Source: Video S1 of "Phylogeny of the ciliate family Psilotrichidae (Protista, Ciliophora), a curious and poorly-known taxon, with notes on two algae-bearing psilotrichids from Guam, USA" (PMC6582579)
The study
The authors describe two hypotrich ciliates, Hemiholosticha kahli and Psilotrichides hawaiiensis, from a stagnant freshwater roadside puddle on Guam, using live observation, silver (protargol) staining, scanning electron microscopy and 18S rRNA gene sequences.

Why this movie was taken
It is the live record of both species. The cells are wild and unstained, with no fluorescent marker; colours are natural, and green in the two psilotrichids comes from algae inside the cells. Two other ciliates, Drepanomonas sp. and Idiometopus turbo, are incidentally included. The paper used bright field and differential interference contrast for live cells (100–1000×); the mode and magnification of each shot are not stated. The first and last frames are single fields with dark debris and carry no species label, scale bar or clock, so which cell is which species is not marked there. Real timing is not given.

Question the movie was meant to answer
What do these ciliates look like alive, and how do they move?

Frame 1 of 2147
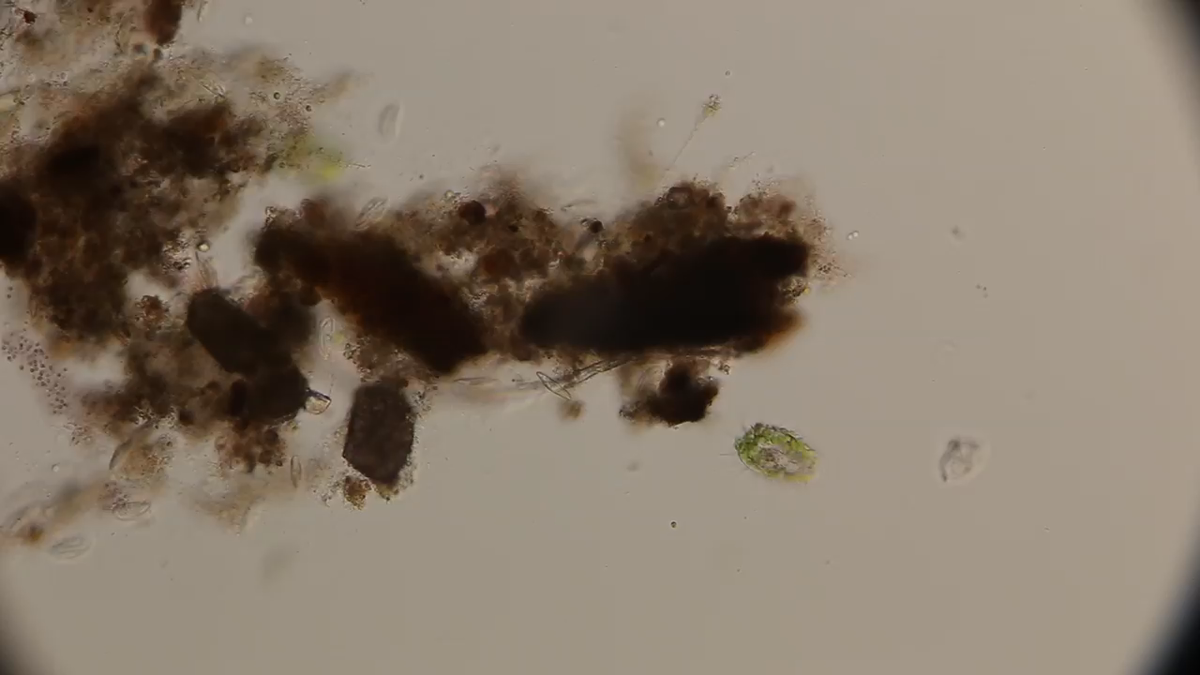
The system is a puddle microcommunity in which single-celled ciliates live around decaying organic matter, a likely source of bacteria and other food. The two psilotrichids are hypotrichs: in this group, cilia are bundled into cirri that work as legs or paddles, while a band of membranelles beside the mouth sweeps in food and helps drive swimming. Both species also carry algae. In other alga-bearing ciliates such partners can supply sugars and oxygen in return for shelter and nutrients; this footage cannot test whether that holds here. The movie asks what these cells look like alive and how they use their cilia to move.

At the start, one alga-bearing ciliate lies in open water just off the debris. Its chlorophyll-rich bodies crowd the cell's periphery around a paler interior, which probably holds nuclei, vacuoles or food, and fine projections at its margin are probably cirri or membranelles. Its outline is intact and plump, so it appears healthy, but I cannot assign it to either species. A nearby colourless cell lacks obvious algae and shows dark lines that could be ridges or folds; it may be one of the incidental ciliates. A blurred pigmented patch by the debris could be another alga-bearing cell or free algae. A single frame cannot show whether any cell is swimming, crawling or resting.

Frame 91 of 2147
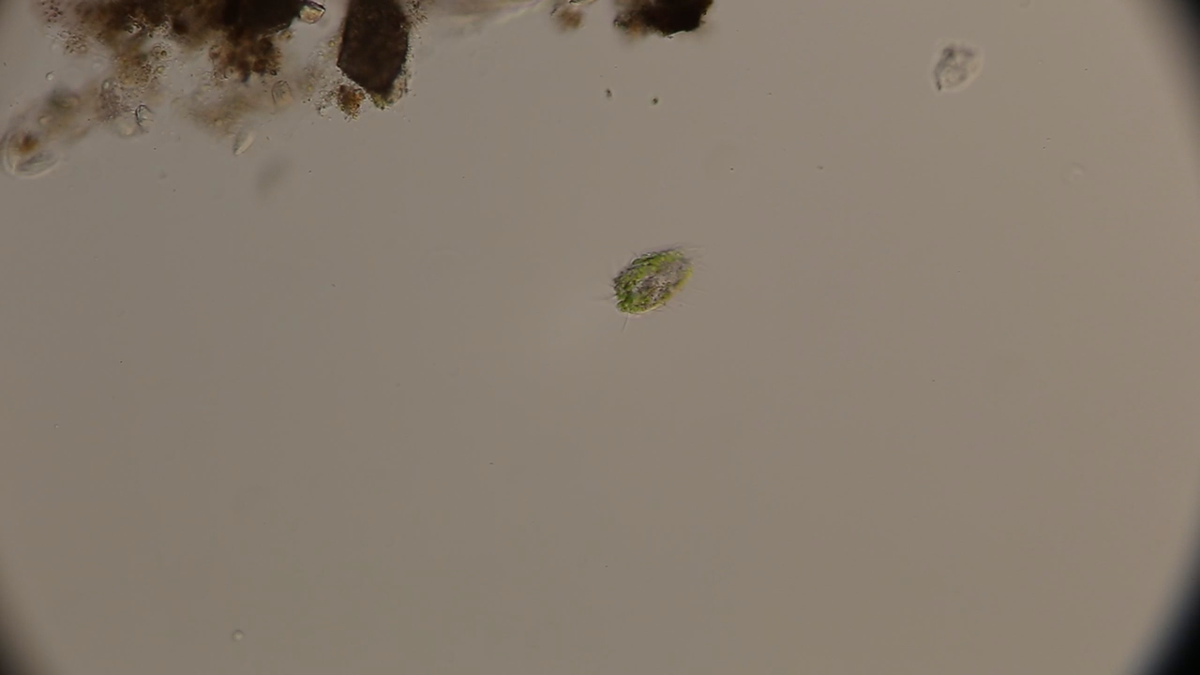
The alga-bearing ciliate is swimming freely, leaving the debris edge on a strongly curved path. Measured against the colourless cell and the debris, which hold their places while the field is shifted to follow the swimmer, it travels away from the debris, swings round and loops back partway. It covers roughly a body length every 15 frames, and its long axis mostly swings with its course. The body stays stiff and plump through these turns, so ciliary thrust rather than body bending probably steers it. Fine bristles, probably cirri, now project from the broad, algae-packed end, and some extend from the paler, narrower end. Uneven thrust from the membranelles and cirri could produce the curve, but individual beats are not resolved.

The colourless cell makes no progress, so it may be resting, attached or dead. Slender transparent cells change position along the debris, showing that other motile organisms live there. The algae keep their peripheral arrangement, with no visible exchange with the water.

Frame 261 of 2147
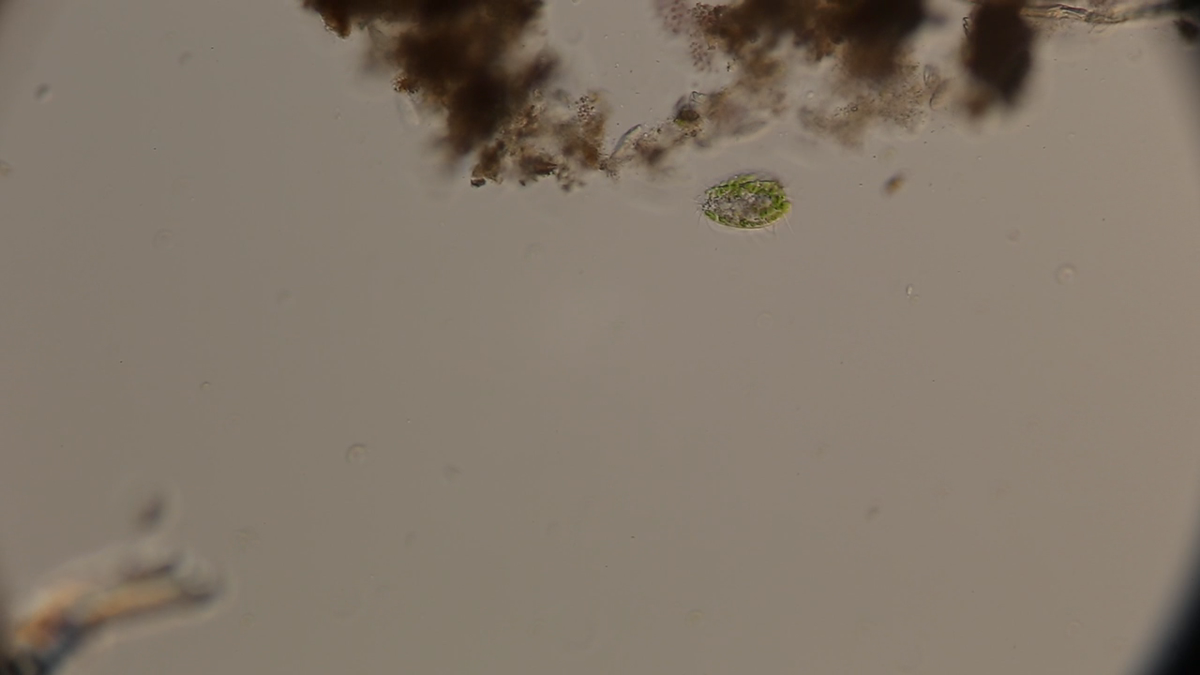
The alga-bearing ciliate makes a wide foraging-like excursion, leaving the debris, looping through open water and returning to its edge. It begins with a tight turn less than a body length across. The bristled, broad end leads into the curve; then the cell backs up by about half a body length while that end still points the other way, pivots, and swims off on a new heading. This looks like the avoiding reaction of *Paramecium*, in which calcium entry briefly reverses the ciliary beat (PMC10206458), although nothing is seen to touch the cell here and its beats are not resolved.

Measured against the debris, it then covers at least three body lengths in each similar stretch of the loop, broad end leading, and slows again beside the debris. Food cues could draw it back, although a chance curved path would look the same.

The cell also rolls: midway it turns edge-on and appears as a slim, tapered blade, then shows its broad face again. So its body is flattened, and "plump" described only the face view. Edge-on, the algae look denser, probably because light crosses more of them. It also swims out of the focal plane, so its path is three-dimensional.

A second, smaller-looking alga-bearing cell with one pointed end appears beyond the debris; it could be the other species, or the same species at another angle.

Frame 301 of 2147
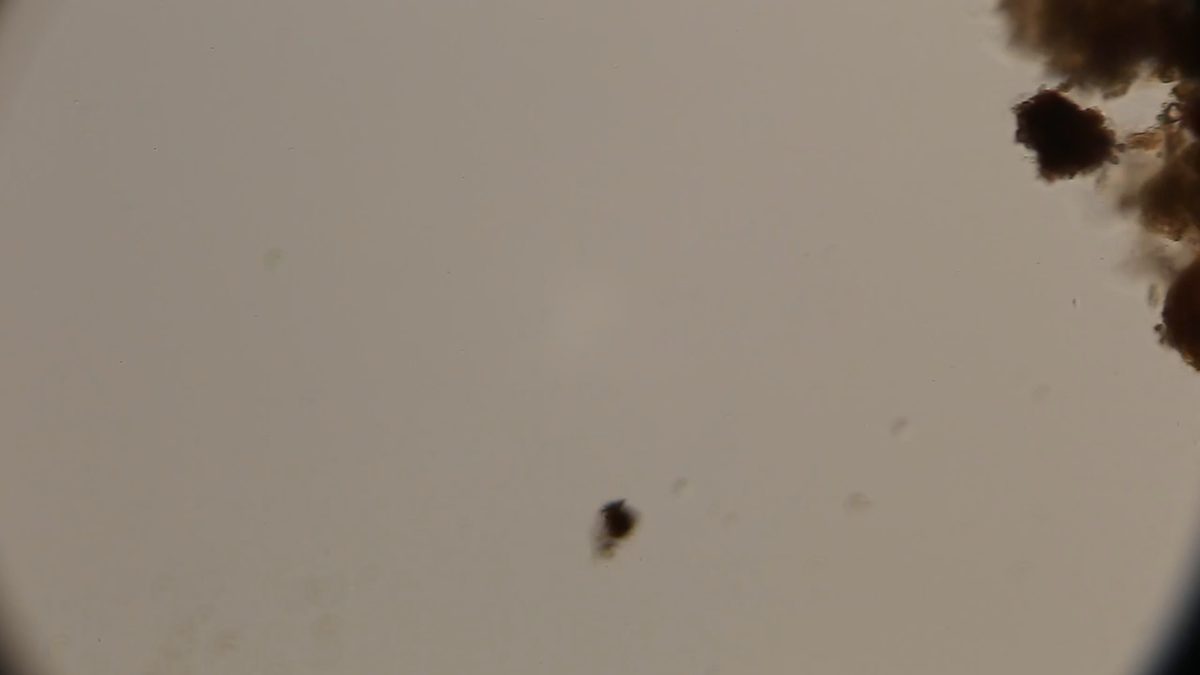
Both alga-bearing ciliates are swimming, but in different ways relative to the debris. The larger one now skirts the debris instead of entering it. Measured against the debris it advances steadily, about two body lengths in 20 frames, edging slightly outward. Such edge-following could keep a grazer near bacteria, but no feeding is visible. It then blurs as the debris sharpens, so it lies at a different depth.

The smaller cell heads away from the debris into open water on a nearly straight course, apparently faster than its neighbour. It looks slender, then broader, so it has probably rolled and is flattened too. It leaves the field briefly, so its identity is inferred from the matching course.

A green patch within the debris keeps its place and is probably free algae or a resting cell. Purplish grains nearby could be purple sulphur bacteria, which would suit stagnant, low-oxygen water. By the end both ciliates are out of view; the remaining dark particle does not move relative to the debris and shows no sign of life.

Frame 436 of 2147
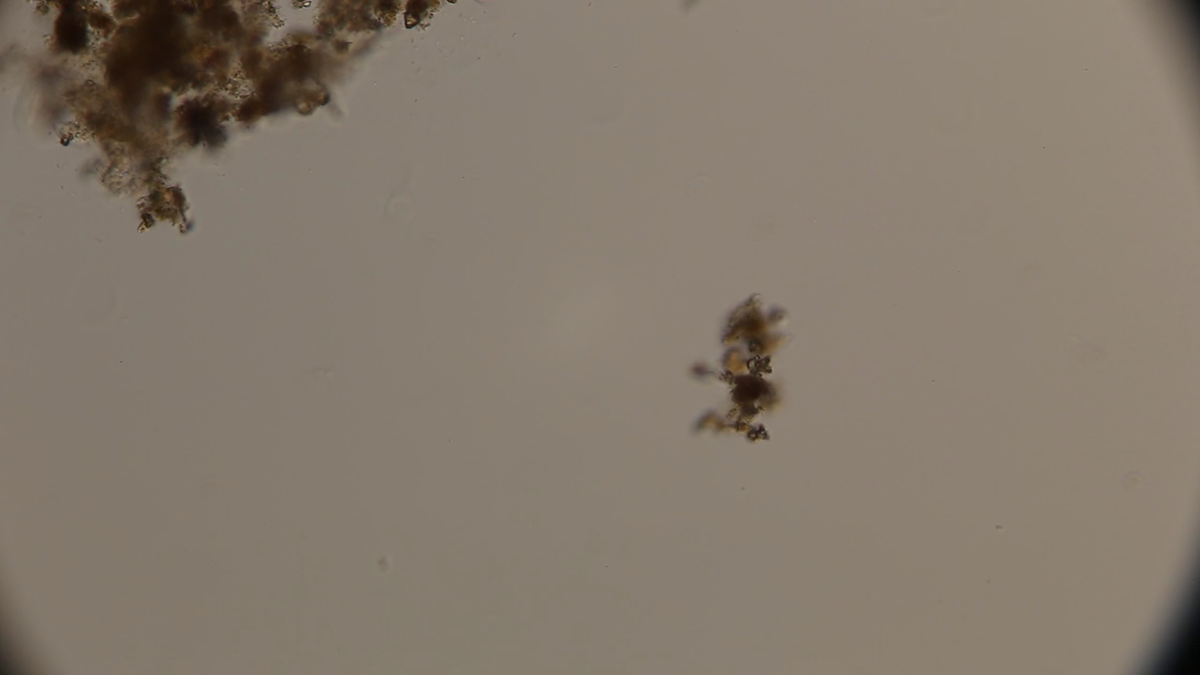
An alga-bearing ciliate crosses open water on a fast, corkscrew-like run between debris patches. Measured against stationary particles, it covers roughly four to five body lengths in each of two 22-frame stretches, about twice the pace of the larger cell skirting the debris earlier. Its overall direction holds, but its heading swings back and forth through about 60 degrees. Its speed and course fit the smaller swimmer, but it was out of view for a while, so that identity is a guess.

The cell alternates between a broad oval, with algae around a paler centre, and a narrow profile that returns every 20 to 24 frames. Two narrow views make one full roll, and the heading swings about once in the same time, so the cell is probably swimming a helix. Steady thrust from the membranelles and cirri, slightly off-axis, would produce this, and in ciliates such as *Tetrahymena* helical swimming is thought to help a cell orient to stimuli (PMC8531007); no beats are resolved.

It passes a small detritus clump without stopping and leaves the field. The larger debris patch then revealed lies roughly on that side, but arrival there is not seen, so attraction to it remains untested.

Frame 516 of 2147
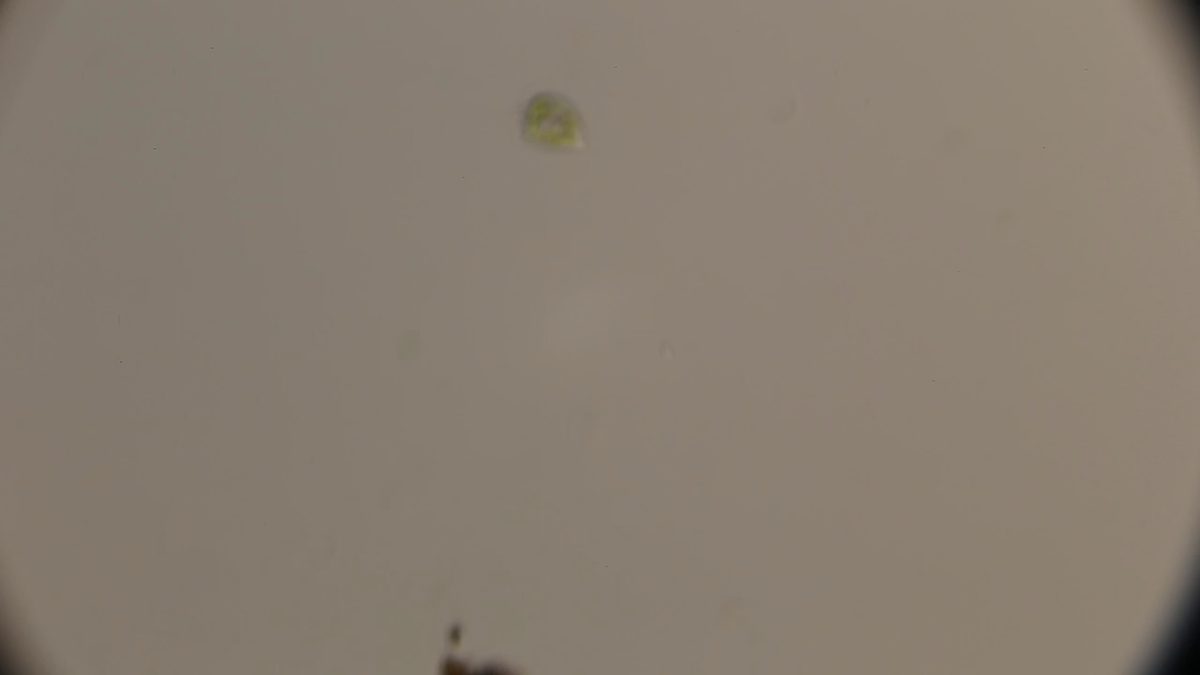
An alga-bearing ciliate, probably the fast swimmer from before although it had been out of view, is cruising through open water. Relative to the debris it covers about 2.5 to 4 body lengths every 13 or so frames, close to its earlier pace. It passes one debris patch without stopping, which weakens the idea that debris was drawing it. Its heading again swings through about 60 degrees and back, so the apparent bends are turns of a helix rather than steering away.

Its pale, pointed end trails in most views, so the blunt end is probably anterior. In hypotrichs that end carries the membranelles, which could supply much of the thrust here.

The cell appears as a thin crescent, a broad face, a crescent again, and later a broad face, with a crescent about every 24 frames, so it keeps rolling at a steady rate. The crescents refine the earlier "flattened" reading: the body is a curved plate. The broad outline returns each time, so the curvature is probably a fixed shape held by a stiff cortex rather than active bending. Edge-on, fine bristles project from its margins, but no beat is resolved. It blurs briefly midway, probably on changing depth.

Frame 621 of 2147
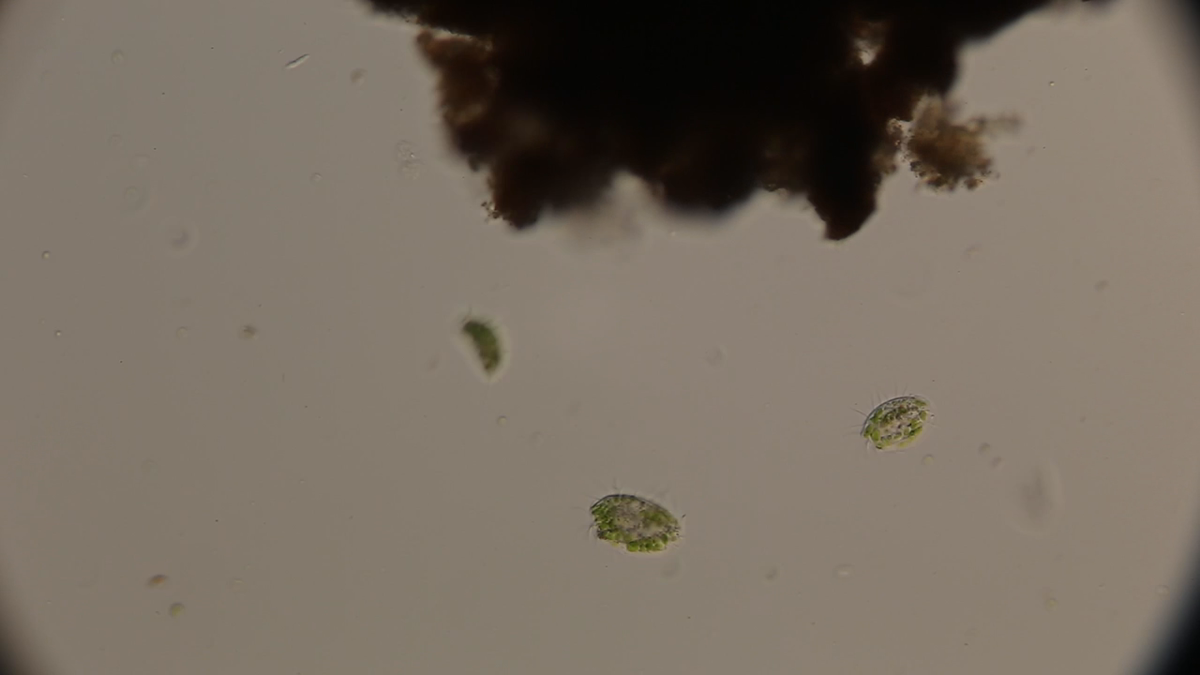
At least three alga-bearing ciliates now share the water beside a large debris mass, and they swim at two distinct paces. The lone fast swimmer first passes a smaller debris patch, covering about four to five body lengths every 18 frames on a gently bending course. At the large mass, two oval cells travel roughly parallel to its edge, the bigger drifting slightly outward, each at only about one to two body lengths per similar stretch. A third, smaller cell then enters at the fast swimmer's pace and heading, so it is probably that cell.

The difference in pace may reflect different species or body sizes, or a different ciliary program; beats are not resolved. The slower pair's sharper views show fine bristles projecting, and on the smaller oval cell they are clearest at the leading end, where hypotrich membranelles and frontal cirri would pull. The small cell again turns edge-on as a crescent, supporting a rigid, curved body. The cells' gathering near detritus could reflect food or chance, and no feeding is visible.

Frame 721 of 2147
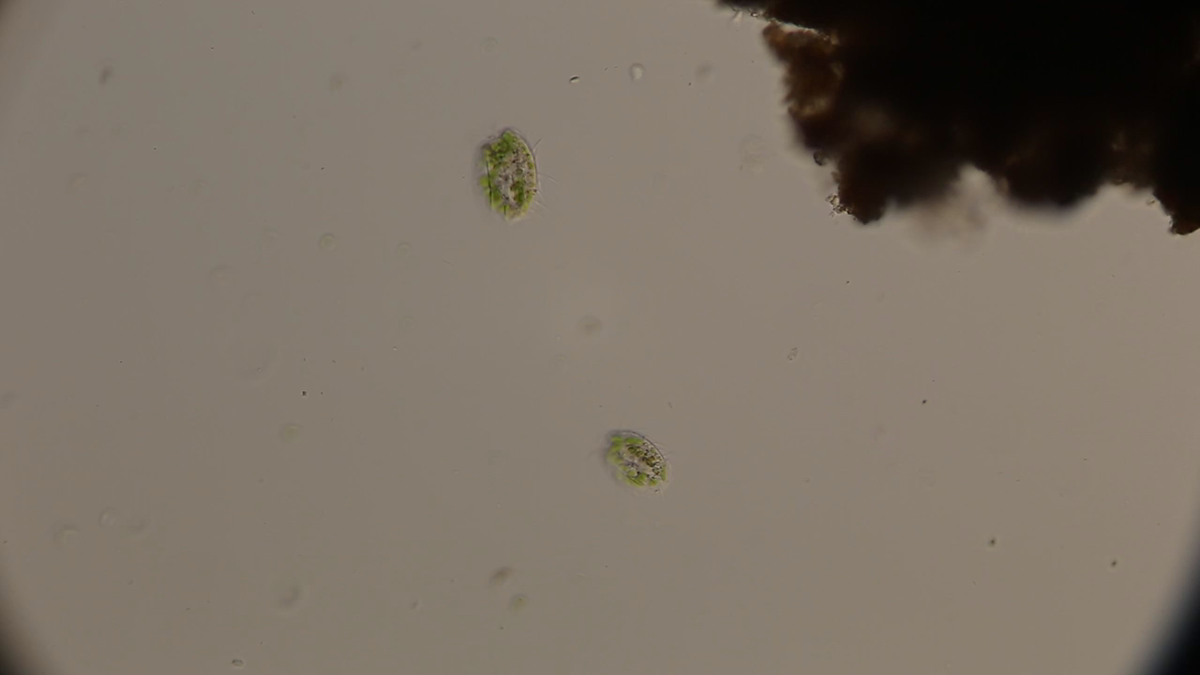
All three alga-bearing ciliates leave the debris edge for open water under their own power: small particles hold their place relative to the debris, so no current is carrying them.

The small cell swims blunt end first up to a projection of the debris and stops just short of it. It then backs off by about half a body length with the blunt end still facing the debris, pivots by roughly a right angle, and runs off at about four body lengths per similar stretch. Its bristled, blunt end leads again and its pointed end, drawn out into a fine thread, trails, which strengthens the view that the blunt end is anterior. Stop, back-up and turn are the steps of a ciliate avoiding reaction, which in *Paramecium* follows contact at the front and a calcium-driven reversal of the cilia (PMC10206458). Contact here is likely but blurred, and the beats are not resolved.

The largest cell slows to about half a body length per stretch as it swings onto a new heading, then picks up again. Unequal thrust from its cirri and membranelles could produce this. Its oval neighbour keeps a steady, slow pace and only turns its axis near the end.

Lasting attraction to the debris now looks less likely.

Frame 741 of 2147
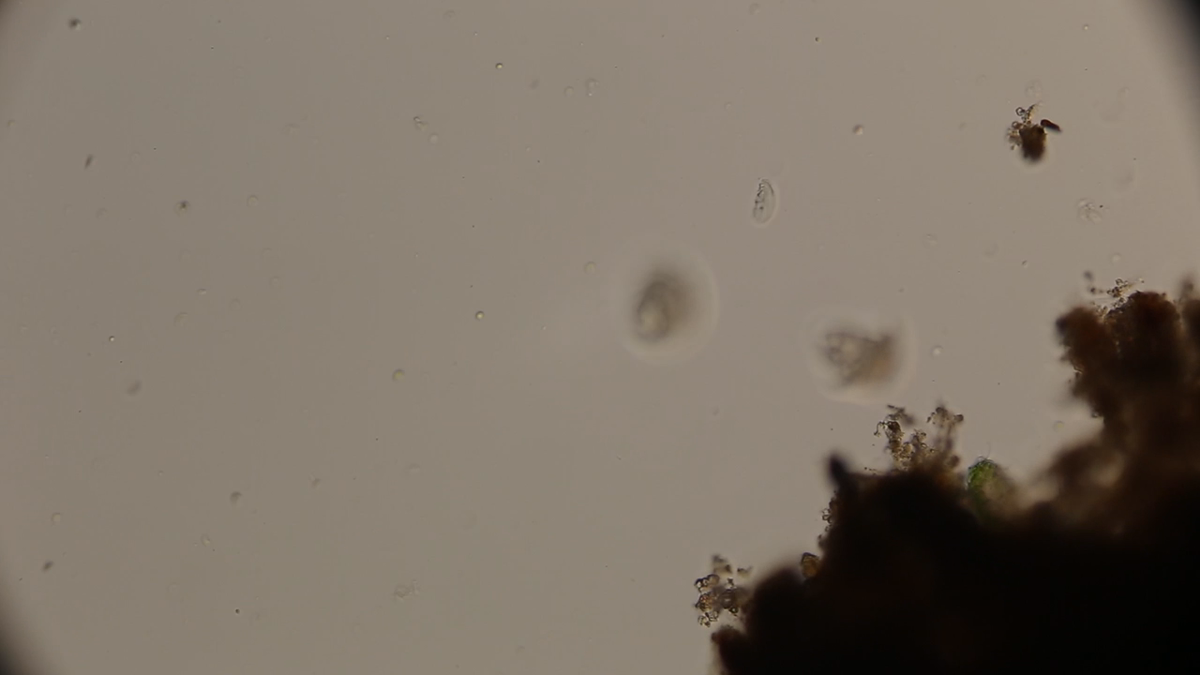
The debris edge turns out to shelter a more mixed ciliate community: an alga-bearing cell sits within it while colourless cells move slowly just outside. The two slow green swimmers are lost as the field moves along the debris, so their fate is unknown. The green body lodged in a notch keeps its place against the detritus, and late on, fine bristles show on its exposed end. They are probably cirri or membranelles, making it more likely a settled ciliate than free algae. It may be grazing or holding on, but no feeding is seen.

Two larger colourless cells creep apart by about half a body length or less each while particles stay put, so they are probably swimming weakly or turning. They lie at another depth, so their changing outlines are uncertain evidence of rolling. A small, slender, granular cell glides outward somewhat faster for its size. The lack of algae fits the incidental species, perhaps *Idiometopus* and *Drepanomonas* respectively, but these identities are guesses.

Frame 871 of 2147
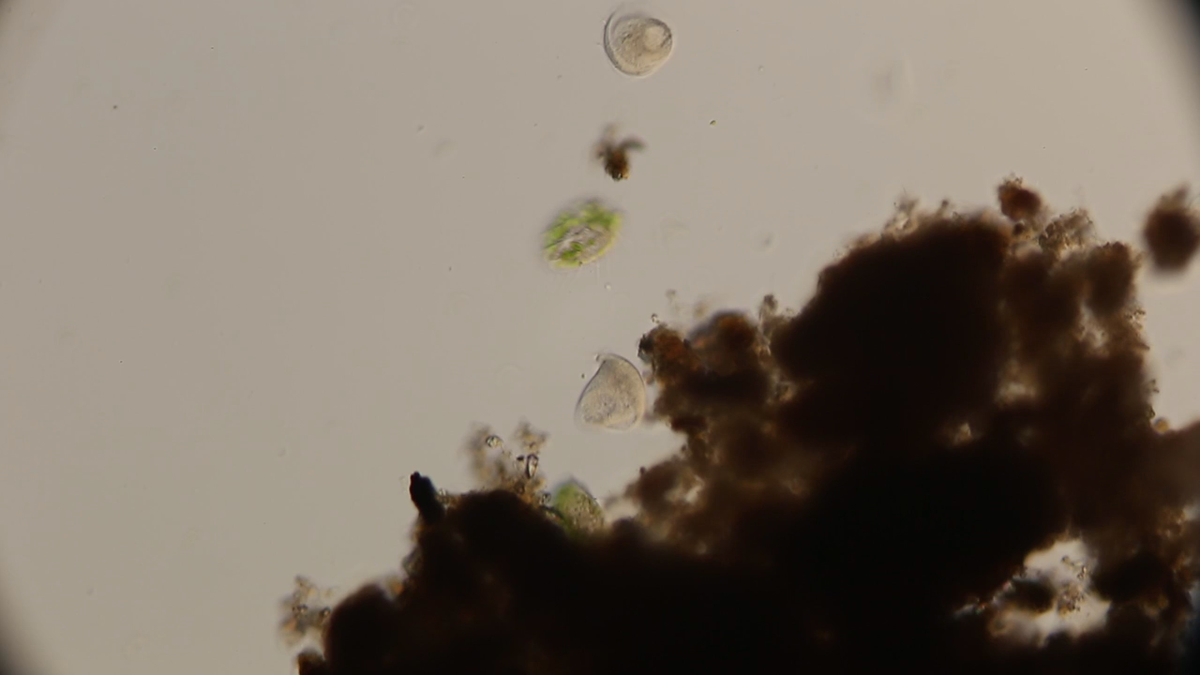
The two larger colourless ciliates are active swimmers, which corrects my earlier "swimming weakly". One covers about two body lengths toward the debris, and the pair come side by side at its edge. They separate without visible fusion, so a lasting mating pair is unlikely and a chance meeting fits. One then swims outward at about two body lengths per 22 frames before slowing, while the other turns almost in place beside the debris. Their outlines switch between rounded and beaked as they come into focus, as a rigid, twisted body would when rotating. That strengthens, but does not prove, the *Idiometopus* guess. The outer cell's large clear vesicle may be a contractile vacuole; no emptying is seen.

An alga-bearing ciliate passes both cells along the debris at a steady two body lengths per similar stretch. Its nearly straight course suggests balanced thrust, and its pace fits the earlier slow swimmers. The lodged green cell stays put.

